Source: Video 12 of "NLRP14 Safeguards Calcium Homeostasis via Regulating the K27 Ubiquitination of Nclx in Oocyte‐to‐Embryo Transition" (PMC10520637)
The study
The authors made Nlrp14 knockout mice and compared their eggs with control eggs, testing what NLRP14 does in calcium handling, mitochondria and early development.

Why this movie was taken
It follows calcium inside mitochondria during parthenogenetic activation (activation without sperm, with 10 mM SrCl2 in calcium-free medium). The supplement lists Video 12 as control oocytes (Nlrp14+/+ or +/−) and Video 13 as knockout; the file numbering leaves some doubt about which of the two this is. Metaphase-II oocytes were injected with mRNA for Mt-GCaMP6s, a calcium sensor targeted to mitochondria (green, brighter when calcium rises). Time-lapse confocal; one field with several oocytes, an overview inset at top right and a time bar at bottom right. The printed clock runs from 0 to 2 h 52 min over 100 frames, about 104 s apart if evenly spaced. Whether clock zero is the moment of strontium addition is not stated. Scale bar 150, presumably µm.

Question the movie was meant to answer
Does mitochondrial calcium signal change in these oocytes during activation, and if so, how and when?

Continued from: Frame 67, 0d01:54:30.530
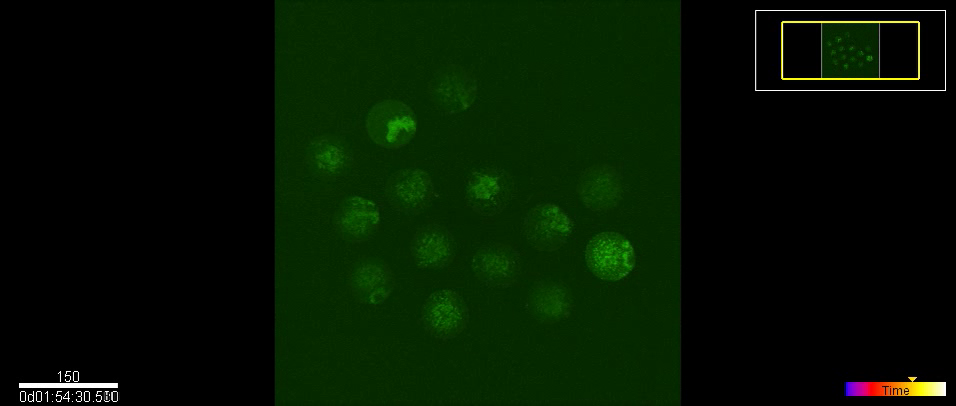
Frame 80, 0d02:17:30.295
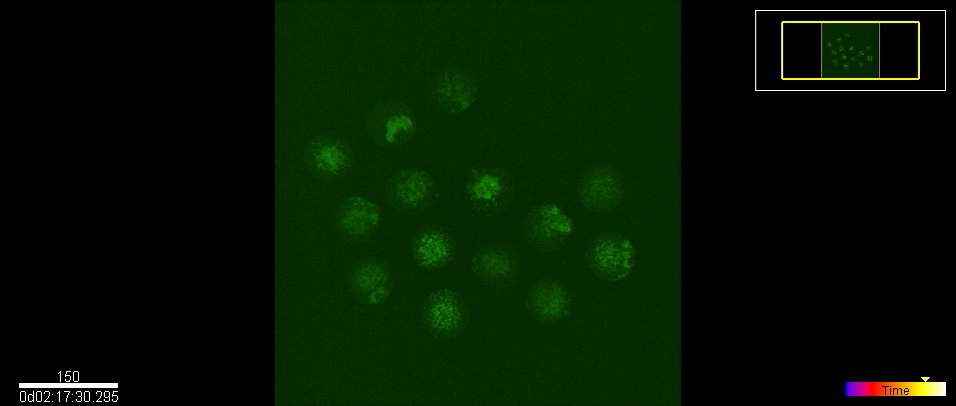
The eggs are still releasing ion from their stores, but in isolated pulses, with quiet frames between them. The clumped egg clears its cytoplasm by 118 minutes. The left egg fires between 128.5 and 130.5, about 15.5 to 19.5 minutes after its last onset, and clears by 134, keeping its steady clock. The egg beside the lower central one fires between 132 and 134; its gap is about 31 to 35 minutes with no pulse between, in keeping with slow store refilling or reduced IP3 receptor sensitivity.

Delayed mitochondrial handling persists. In the far-right lower egg, granular mitochondria stand out more at 118 as the diffuse glow weakens, then fade by 125, but only to about a third above their pre-pulse level. The egg beside the lower central one glows throughout at 134 and keeps bright granules after its cytoplasm clears by 137.5. Uptake still appears to work more than two hours into the recording, while unloading looks incomplete in some eggs.

The right-hand egg has also changed shape: by about 120 minutes its mitochondria-rich side is drawn out into a blunt cone. This could be a second polar body being pushed out, as meiosis resumes, but without DNA or spindle labels a simple bleb is possible.

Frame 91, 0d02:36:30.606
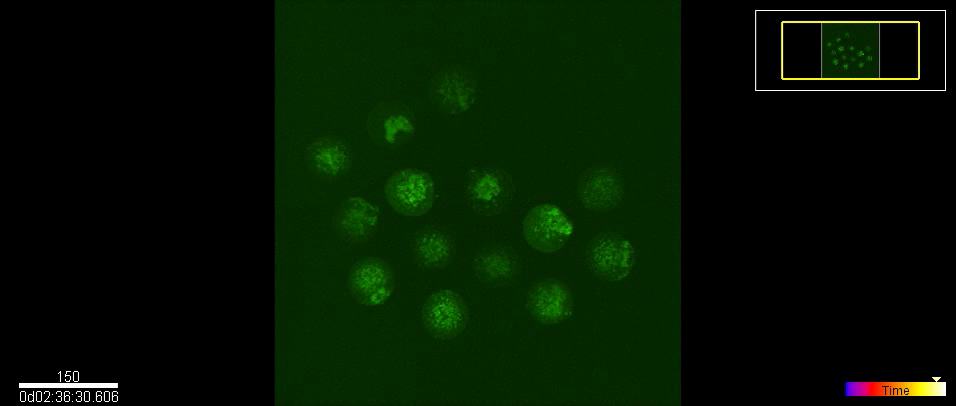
The eggs fall quiet and then release ion from their stores again in a cluster, so the machinery is still excitable more than two and a half hours into the recording. No egg clearly fires from 140.5 to 146 minutes. The left egg then fires by 149.5, the bottom, lower-left and lower-right eggs brighten by 153, and the upper-left-central and right-hand eggs light out to their edges by 156.5. Those last two had no pulse in any frame for about 66 minutes, the lower-left egg for more than 90 and the lower-right egg for over 100. Their strong glow again argues against bleaching as the cause of silence.

Six onsets within about 10 minutes could be chance, or a shared disturbance. The remaining eggs stay near baseline, so a lamp change is unlikely.

Mitochondria still lag. The lower-left egg glows diffusely at 153 and its granules are brighter by 156.5, while the bottom egg keeps bright granules as its cytoplasm begins to dim. Both fit delayed uptake and slower export. The left egg's mitochondria unload most of their load by 156.5. Its edge is now notched beside a small, bright projection, perhaps a second polar body or a bleb, beside the rim where mitochondria had formed a crescent.

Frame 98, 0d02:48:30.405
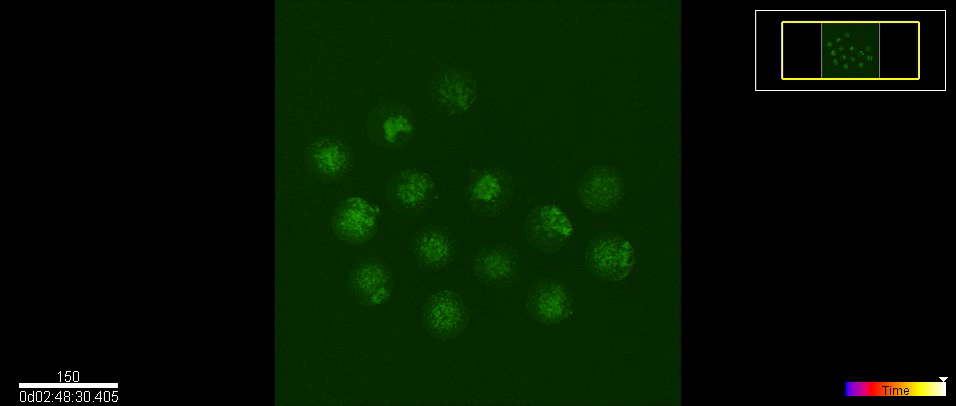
The eggs finish their cluster of pulses and go quiet until one restarts, so stores still discharge and recover nearly three hours into the recording. The upper-left-central and right-hand eggs keep a cytoplasmic glow at 158 minutes but lose it by 160, ending pulses of under 7 minutes. Clearance therefore remains fast even after their long silences. Their granular mitochondria are still bright at 160 and fade over the next few minutes, as do those of the lower-left egg, but at 167 minutes all three remain about a quarter to a third above their level before the cluster, and the lower-right egg's mitochondria hardly fade at all. Export is therefore slow or incomplete on this timescale.

The left egg alone then fires between 167 and 168.5, with diffuse and granular signal rising together at this sampling. It does so about 17.5 to 21 minutes after its last onset, close to its spacing an hour earlier. Its refill and IP3 receptor recovery probably hold steady while some other eggs slow. Because the recent cluster has not repeated together, a lasting shared rhythm looks unlikely, though a one-off disturbance remains possible.

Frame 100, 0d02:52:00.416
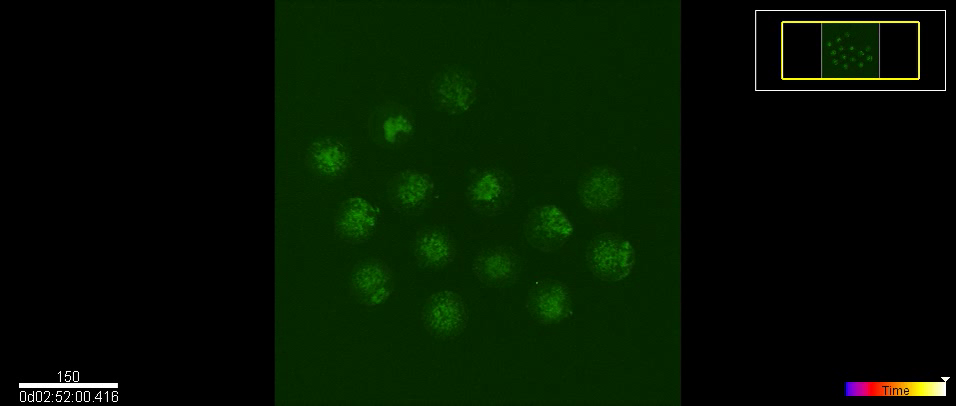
The left egg ends its pulse and the recording closes with the eggs otherwise quiet. Its diffuse cytoplasmic glow weakens by 170.5 minutes and is largely gone by 172, so this pulse lasted under about 5 minutes, like its other late ones. Its mitochondria still stand out at 170.5 and are dimmer by 172, again fitting export that trails cytosolic clearance. No other egg clearly fires, and the mitochondrial masses in the clumped and upper central eggs change little, dimming slightly.

Over nearly three hours, then, mitochondrial signal does change during activation: it rises in pulses, usually just after cytoplasmic release, and decays over minutes, in several late pulses only part of the way. Beneath the pulses, resting signal fell by about half in the first half hour and has since climbed back in most eggs. Pulses become shorter after a prolonged first response and sparser in most eggs, probably as stores refill more slowly or IP3 receptors lose sensitivity, though the left egg keeps a steady interval of about 17.5 minutes. Untargeted sensor and possible strontium binding limit how much of each rise is mitochondrial calcium. These eggs alone cannot show what NLRP14 contributes.

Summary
Strontium probably enters the eggs and sensitises IP3 receptors until each egg's endoplasmic reticulum discharges. Pumps then clear the cytosol while mitochondria take up part of the released ion and export it slowly.

The upper central egg is probably already in a pulse at the start. From about 3.5 minutes, eggs are recruited one by one, and by 54 minutes all 14 have pulsed, including the dim top egg. Many first responses are prolonged, lasting 22.5–26 minutes in the left egg, while later pulses usually last under 7. Firing is densest between 30 and 60 minutes and then thins out, with a lull at 66–74.5. The clumped egg's successive gaps lengthen steadily, about 10.5, 12, 14, 17.5, 24 and 28 minutes, probably from slower store refilling or reduced receptor sensitivity. The left egg is the exception, refiring about every 17.5 minutes to the end. Six eggs fire within about 10 minutes near 147–157, two of them after more than 90 minutes of silence; this could be chance, and no shared rhythm follows.

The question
The movie answers partly. Signal from mitochondria does change: it rises in repeated, unsynchronised pulses, generally after the cytoplasm lights, and decays over minutes. The best evidence is the upper central egg at 83.5–87 minutes, where the clumped mitochondria brighten by half while the cytoplasm holds level, then outlast it, and the lower central egg at 107.5–114.5, which repeats that order. Some sensor is apparently cytosolic, and strontium may bind it, so the mitochondrial calcium component cannot be measured here. Unloading is nearly complete after early pulses but not after several late ones. In the companion movie listed as the knockout, the same measurement finds pulses in 7 of 13 eggs (29 onsets) against 14 of 14 here (57 onsets). That is one field each, with unknown sensor dose, and this file's own genotype is only presumed control, so NLRP14's role stays open.

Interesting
1. Resting signal follows a shallow U. Quiet eggs lose about half their signal by 31.5 minutes, then climb, and the far-left egg ends as bright as it began. Bleaching or defocus alone would not give this shape, since it recovers and granules stay equally distinct. The companion movie shows a similar fall and rise, so pH, temperature, new sensor or strontium loading may be involved. Separately, the far-right lower and lower-right eggs step up by about a third after late pulses, which could mean ion retained in mitochondria. Confidence is high for the signal, low for the cause. Test with a ratiometric mitochondrial sensor, a calcium-insensitive control and uniporter or NCLX inhibition.

2. Egg shape changes late. The right-hand egg draws out a mitochondria-rich cone, clear by about 120 minutes, and the left egg's edge is notched beside a small projection by about 150. These may be second polar bodies, which mouse eggs oscillating in strontium usually form (PMC7846092), or blebs. By contrast, the ring at the lower-left egg's edge is present from the first minutes, so it is more likely a first polar body or the spindle region. Confidence is low to moderate. Test with DNA, spindle and membrane labels.

3. Two eggs with clumped mitochondria still oscillate, so an even mitochondrial distribution seems unnecessary for pulsing. Local ATP supply could still suffer. Confidence is high for oscillation, low for consequences. Test by dispersing or clustering mitochondria while imaging ATP and cytosolic calcium.

